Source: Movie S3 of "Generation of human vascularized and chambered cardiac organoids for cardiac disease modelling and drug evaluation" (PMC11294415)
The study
The authors make cardiac organoids from human induced pluripotent stem cells (hiPSCs). Spheres of hiPSCs directed towards vascular cells are each enveloped with 100,000 purified hiPSC-derived cardiomyocytes and cultured with VEGFA and FGF2. Some organoids are injured by touching them for 3 s with a needle cooled in liquid nitrogen, with or without the drug captopril afterwards, and their function is examined.

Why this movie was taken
It is the control in the cryoinjury experiment, for comparison with movies of injured organoids and injured organoids given captopril. Injury was done at day 25 of differentiation and calcium was recorded at day 28. The caption does not name the dye; the green signal is most likely Fluo-4 AM, the calcium indicator (brighter when calcium rises) used for these recordings under a fluorescence microscope. Single panel, one organoid. No clock or scale bar is visible in the frames seen; frame interval and scale are not stated.

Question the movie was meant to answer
In a control organoid, does the green signal or the organoid's shape change over time, and how do different regions compare?

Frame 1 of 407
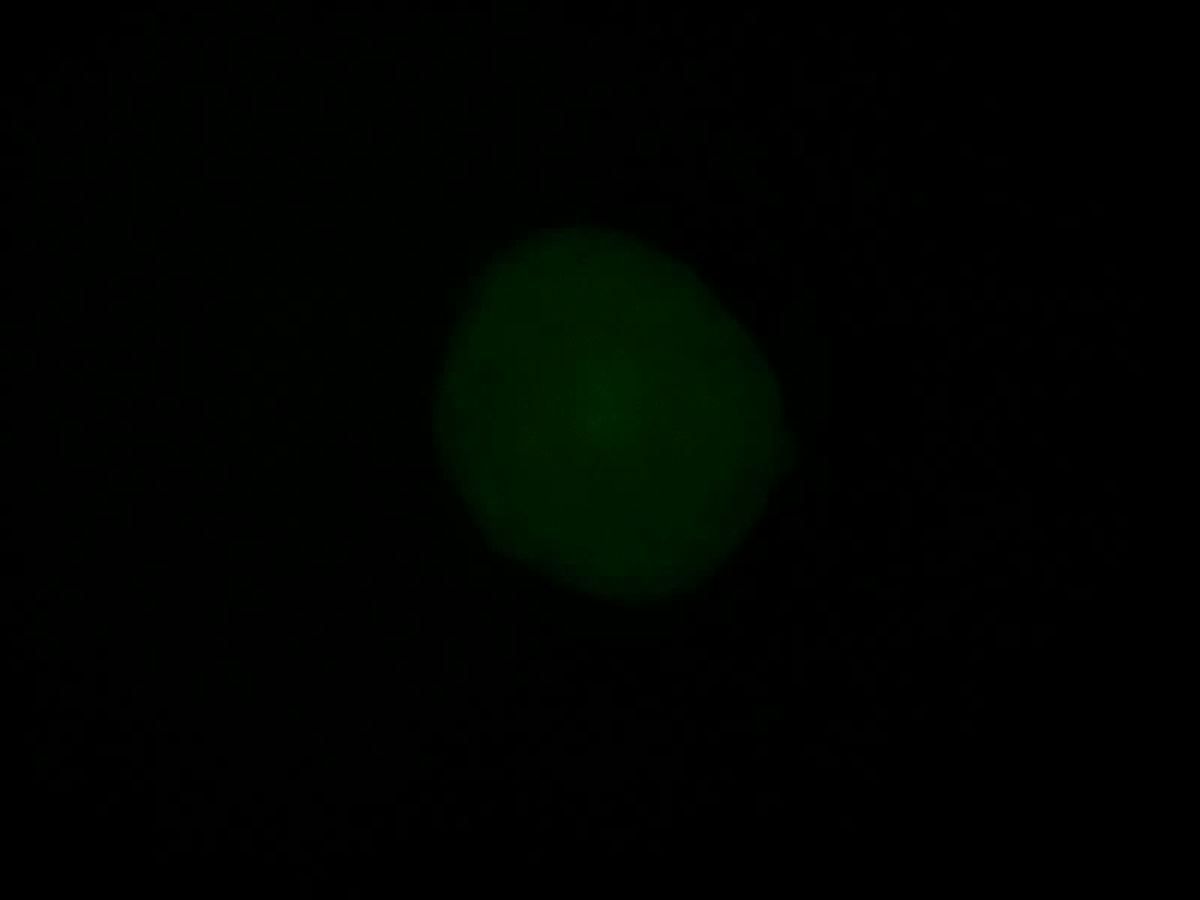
This is an uninjured day-28 cardiac organoid, a core of hiPSC-derived vascular cells wrapped in cardiomyocytes. In cardiomyocytes generally, an action potential opens L-type calcium channels, and the entering calcium triggers more release from the sarcoplasmic reticulum through ryanodine receptors. The calcium binds troponin C and switches on contraction; SERCA and the sodium-calcium exchanger then clear it so the cell relaxes. Gap junctions pass excitation between neighbours, so a well-coupled tissue should fire nearly together, whereas scarred or dead tissue would block or delay the spread. The calcium indicator, probably Fluo-4, reports this cycle, and the control sets the baseline for judging cryoinjury and captopril.

At this moment the organoid gives only a faint, nearly even signal throughout its rounded body, which fits cardiomyocytes resting between beats with low cytosolic calcium. One frame cannot prove that: weak dye loading or a quiescent tissue would look similar, and only a later rise would separate them. The centre is slightly brighter than the rest, probably because more tissue lies in the light path there, not because its calcium is higher. No large dark sector interrupts the signal, and the outline is continuous apart from a faint bulge on one flank.

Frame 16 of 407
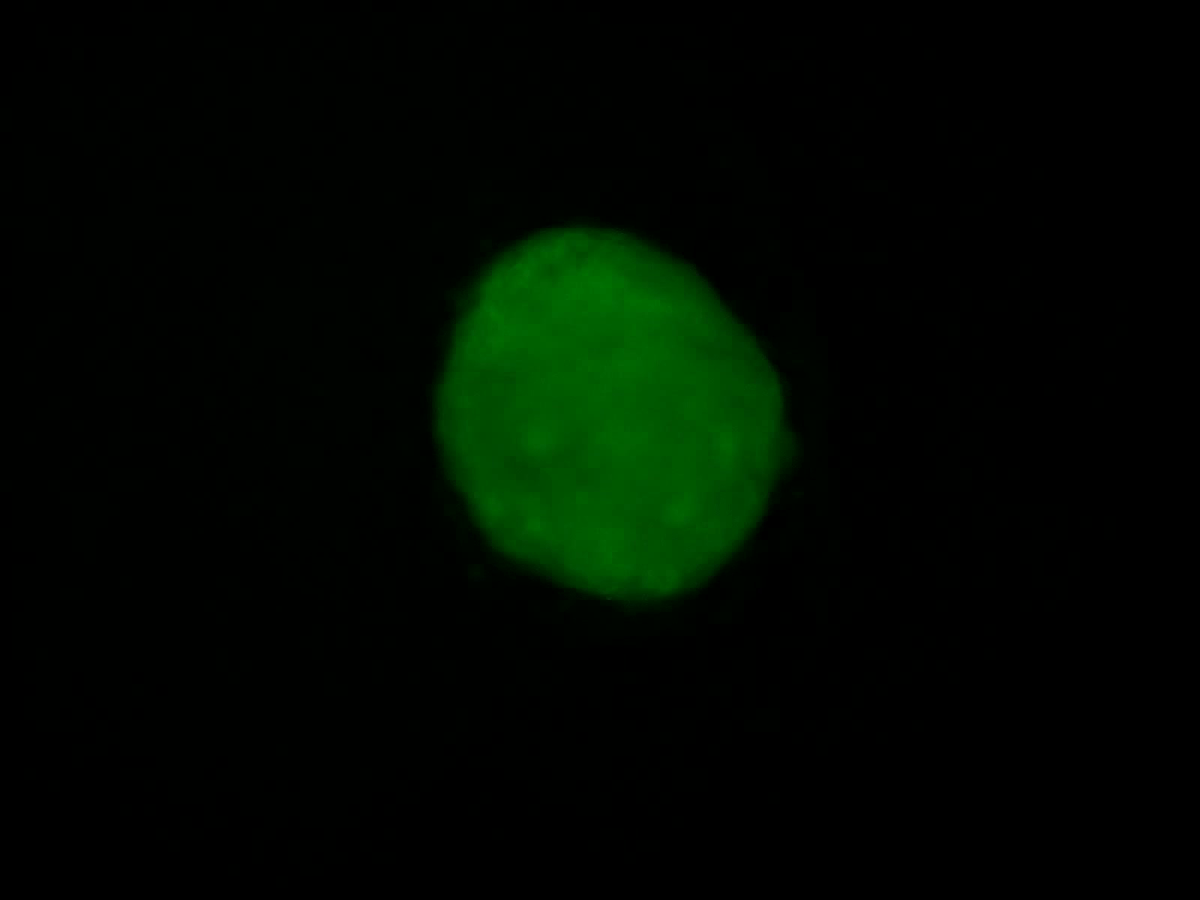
The cardiomyocytes have fired together: a calcium transient fills the whole organoid. The tissue stayed at rest, dimming slightly through frame 13, perhaps as SERCA and the exchanger finished clearing an earlier beat. By frame 16 the indicator had risen several-fold everywhere, which rules out a quiescent tissue or failed dye loading. Such an abrupt rise fits an action potential opening L-type channels and triggering sarcoplasmic reticulum release.

Every sector is lit within three frames, so excitation probably spread through gap junctions with no sizeable block. At frame 14, when the tissue has covered only about a tenth of its rise, the side opposite the small bulge is ahead and the flank between the bulge and the brighter end is behind. Excitation therefore probably entered the visible face from the side opposite the bulge, though the lag is only a fraction of a frame.

The response is patchy, strongest toward one end with scattered brighter spots, probably reflecting cardiomyocyte density, dye loading or focus. The resting central glow does not dominate now; dye in the non-beating core or uneven illumination could contribute to it. The outline barely moves, so contraction is not yet clear.

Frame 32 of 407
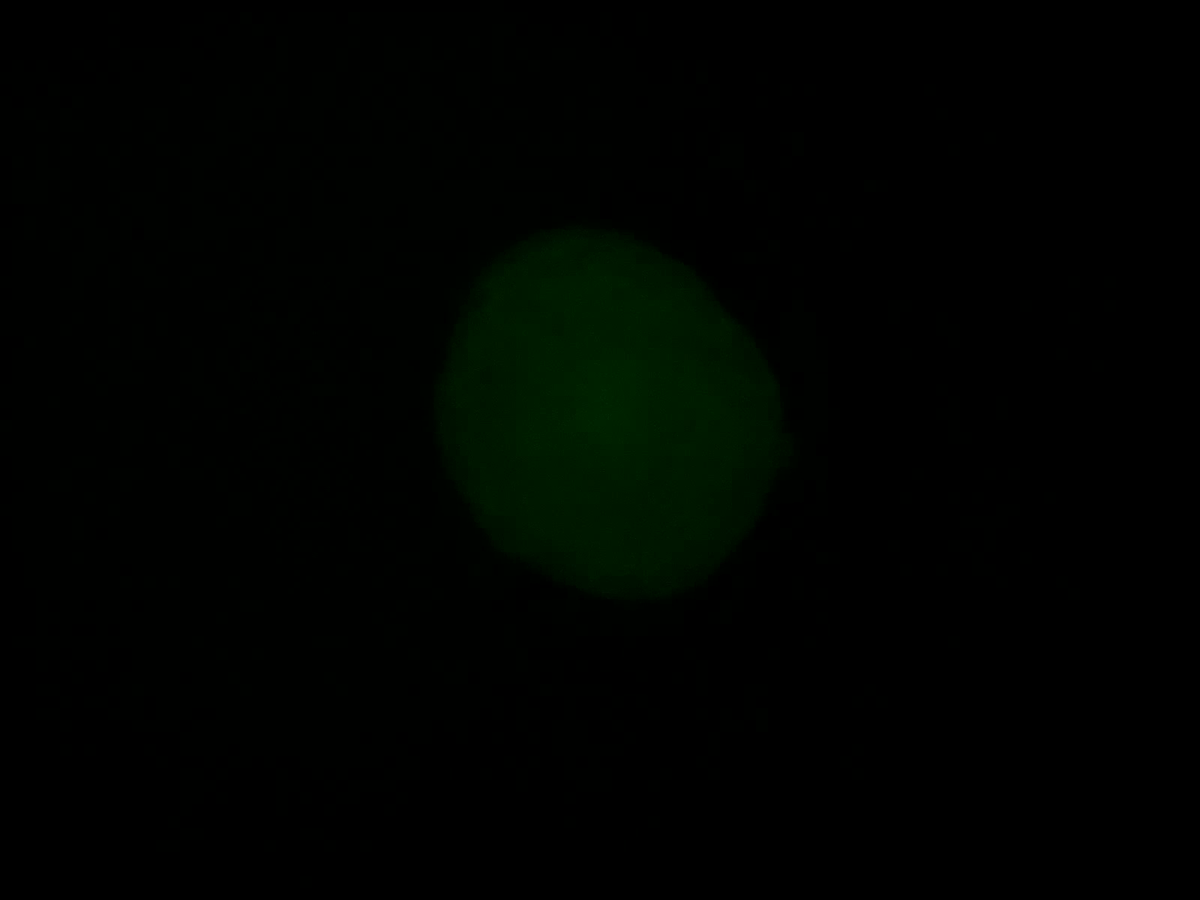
The cardiomyocytes have cleared most of the calcium of that beat and returned close to rest. The indicator, still rising at frame 16, is highest at frames 17–18, about fivefold over rest, then falls to a faint level by about frame 31 and only creeps down after that. The rise took about four frames and the fall about thirteen, the asymmetry expected when release channels open nearly together and pumps then remove the calcium. SERCA probably does most of this, with the sodium-calcium exchanger exporting the rest, though the indicator's own calcium binding can slow the apparent decay. The pauses at frames 19–21 and 29–31 are single images held for three frames, as already at frames 9–11, so they are not plateaus in calcium.

All regions fade together, and none stays loaded with calcium, as damaged or overloaded tissue might. The patches fade with the transient, so they mark calcium-responsive cells. The central glow remains, which fits a background from the thick centre or non-beating core beneath the beating layer. The outline hardly shifts, so relaxation is not visible mechanically.

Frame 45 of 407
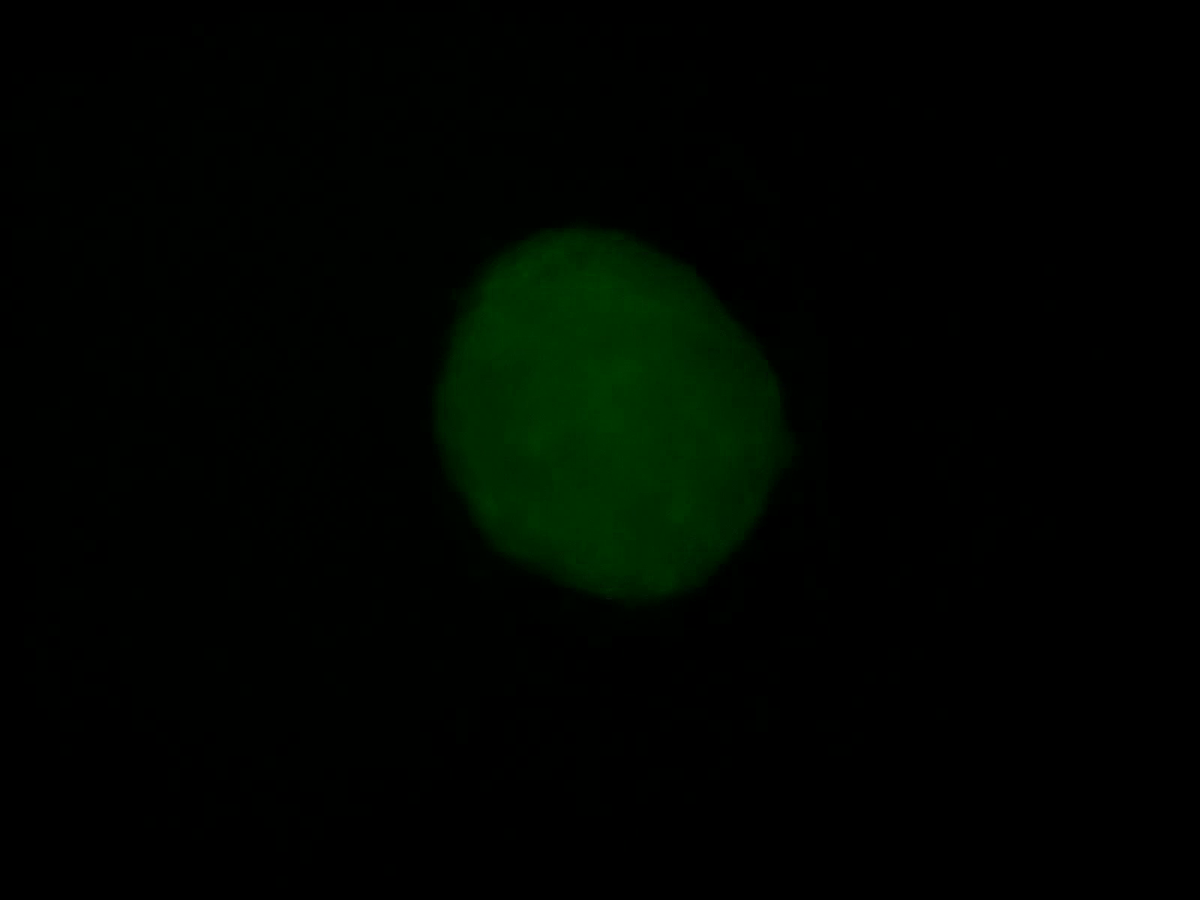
The cardiomyocytes have begun a second beat on their own, about 31 frames after the first, the first hint of a regular rhythm, though one interval cannot establish it. hiPSC-derived cardiomyocytes commonly pace themselves: their inward-rectifier current is often almost negligible (PMC4315032), and the HCN "funny" current found in spontaneously beating ones (PMC8245366), helped by spontaneous sarcoplasmic reticulum release, can let the membrane drift to threshold. That diastolic drift is invisible here, as the indicator shows no gradual rise before the upstroke.

Instead the signal sinks slightly further through frame 44, so clearance was not quite finished at frame 32. The same slow tail probably explains the dimming before the first beat. At frame 45, one frame later, the whole organoid has brightened about twofold, with no silent sector. One flank, between the bulge and the brighter end, is dimmer. It was also behind early in the first beat's rise, so it probably starts a little later than the side opposite the bulge, and excitation may be taking the same route again. The outline still barely moves.

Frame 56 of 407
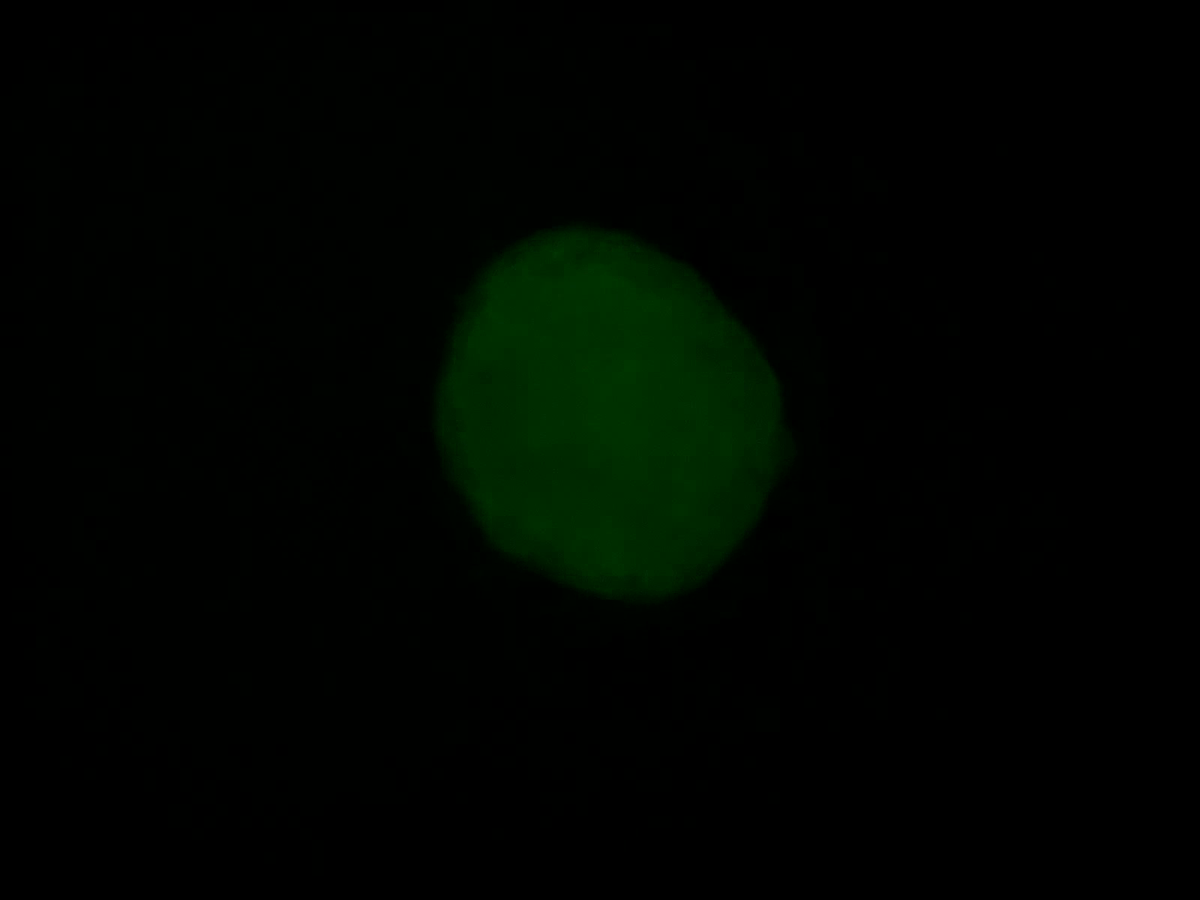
The cardiomyocytes completed the second beat's upstroke and have now cleared most of its calcium. The indicator is brightest at frame 48, so frame 45 did catch the rising phase, and by frame 56 it is back near that partly raised level, with clearance still unfinished. Again release is quick and removal slower, as expected when pumps must reverse a brief channel opening.

The flank that lagged at frame 45 lights up fully by frames 47–48, about as strongly as the side opposite the bulge, so its cells respond well. Its dimness at frame 45 was therefore mostly a late start, by a fraction of a frame, as expected of excitation crossing coupled tissue rather than of weak or injured cells. It does not stay bright longer than its neighbours as the signal falls. The brighter end and spots recur, pointing to stable differences between regions.

The stall at frames 49–51 is again one image held for three frames. Allowing for it, calcium falls smoothly after a brief top, with no sign of a real shoulder. The outline still shows no clear contraction.

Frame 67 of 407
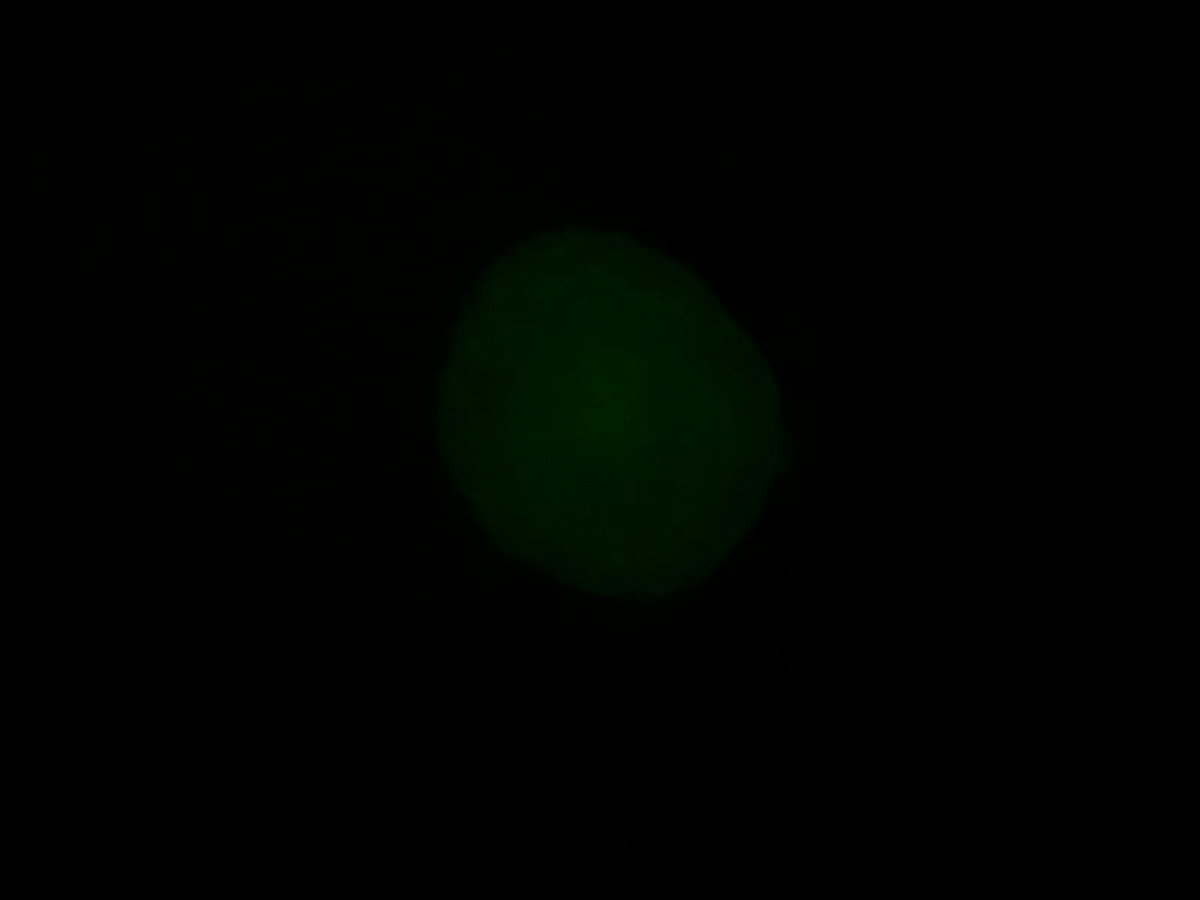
The cardiomyocytes have finished clearing most of the second beat's calcium and are resting again. The indicator drops quickly from frame 56 to about frame 60, then only creeps down through frame 67. The main fall from the frame 48 peak therefore takes about thirteen frames, much as after the first beat, so removal looks repeatable from beat to beat. The slowing fits pumps working against a shrinking calcium load: SERCA and the exchanger remove less per unit time as cytosolic calcium nears its resting level, and slow release from buffers or dye may lengthen the tail.

The signal again settles at a faint level, with no obvious sign that calcium is building up, as expected if entry and export balance over each cycle. All sectors fade together, the flank included, leaving the central glow. No third upstroke has begun, which is compatible with the roughly 31-frame interval seen once. The outline still shows no clear mechanical relaxation.

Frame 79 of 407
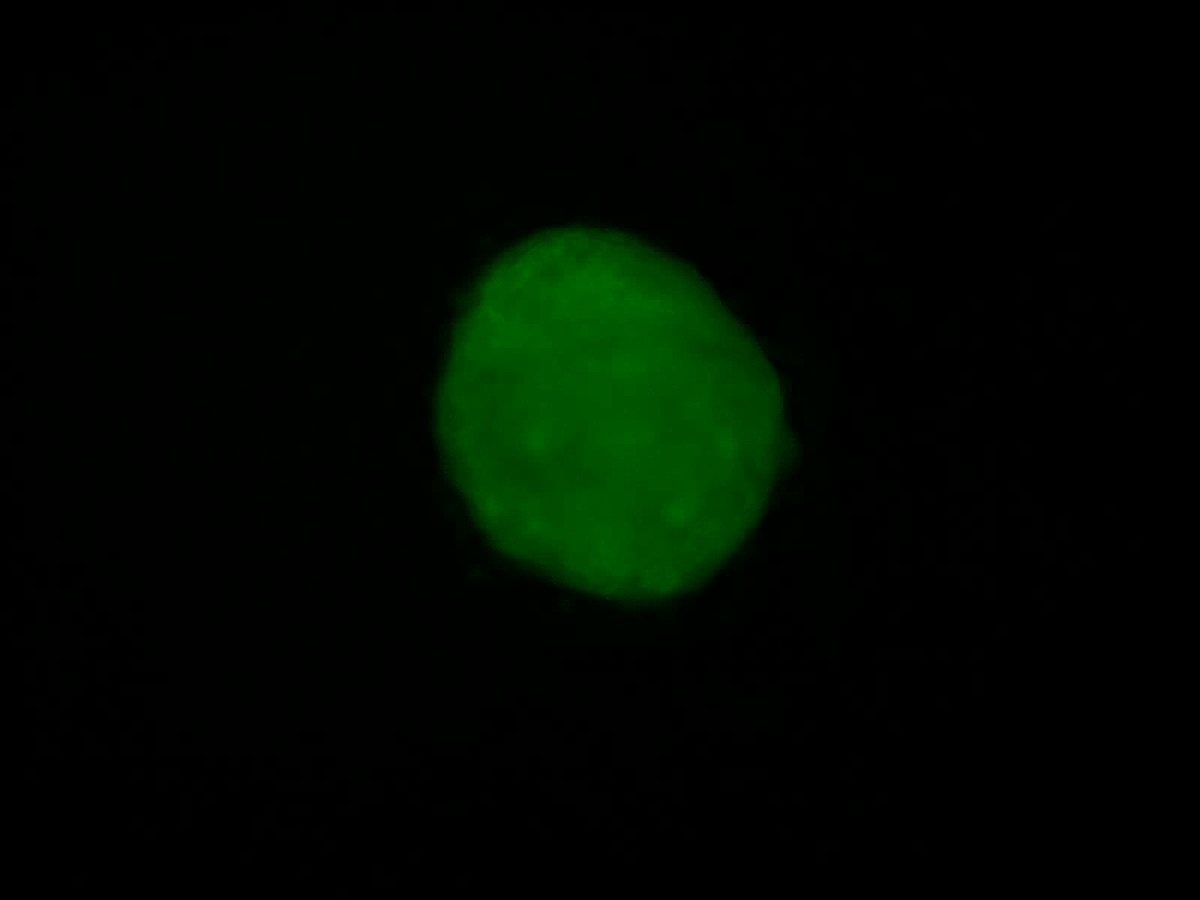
The cardiomyocytes have fired a third spontaneous beat. The indicator sinks slightly through frame 78, as removal finishes, then at frame 79 is several-fold higher across the whole organoid. No slow calcium rise precedes the upstroke. Frame 79 already shows the rise about four-fifths done and nearly even across the tissue, too late in the upstroke to show the route of excitation.

Every tenth frame or so the file holds one image for three frames, and that image belongs to about two frames later, so the jump at frame 79 looks sharper than the tissue's own rise. Allowing for this, the beat comes about 34 frames after the second, against about 31 for the first interval. The rhythm repeats but is not perfectly even, as spontaneous pacing would be if the membrane drifts to threshold at slightly different rates.

The flank that lagged at frame 45 is lit here along with its neighbours, so conduction does not fail there. The bright end and scattered spots return, while the resting central glow no longer stands out. The outline shows no clear contraction, perhaps because it trails the calcium rise.

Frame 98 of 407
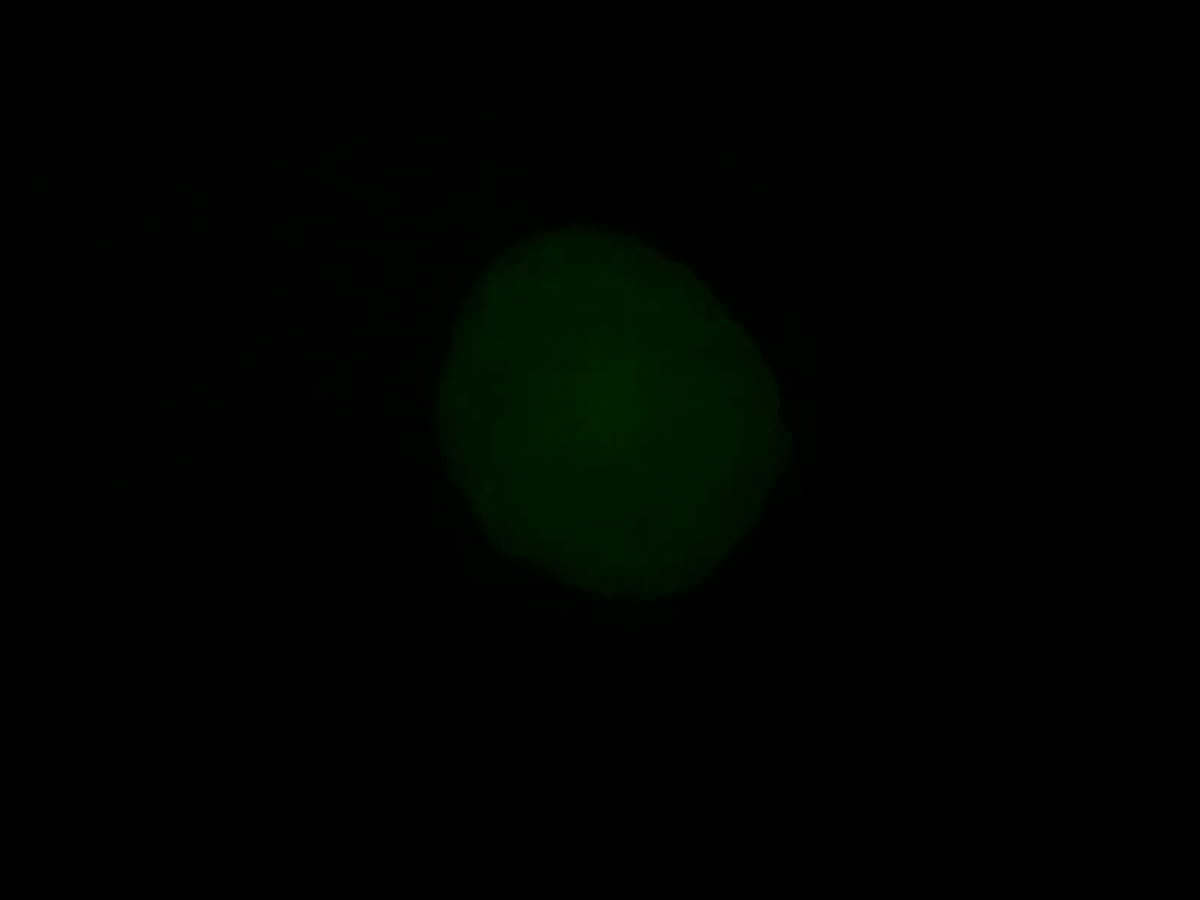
The cardiomyocytes completed the third release and have since cleared most of its calcium. The indicator climbs from frame 79 to its highest level at frame 83, so frame 79 caught the upstroke. It stays close to that maximum for about three frames, is about as bright at frame 85 as at frame 79, and is near rest by frames 95–98. The sudden step at frame 89 is another held image, not a sudden clearance. The brief rounded top would fit calcium entry through L-type channels during the action potential plateau partly offsetting removal, although slow dye kinetics could also blunt it. The first beat's top at frames 17–18 was similarly rounded, so this need not be special to the third beat.

From the highest level to near rest again takes about thirteen frames, so clearance, probably mainly by SERCA with the exchanger, is similar across three beats despite the uneven spacing.

The flank that starts slightly late rises fully and falls with its neighbours. No sector retains raised calcium; the faint central glow remains. The outline still shows no clear contraction, and no fourth beat has started.

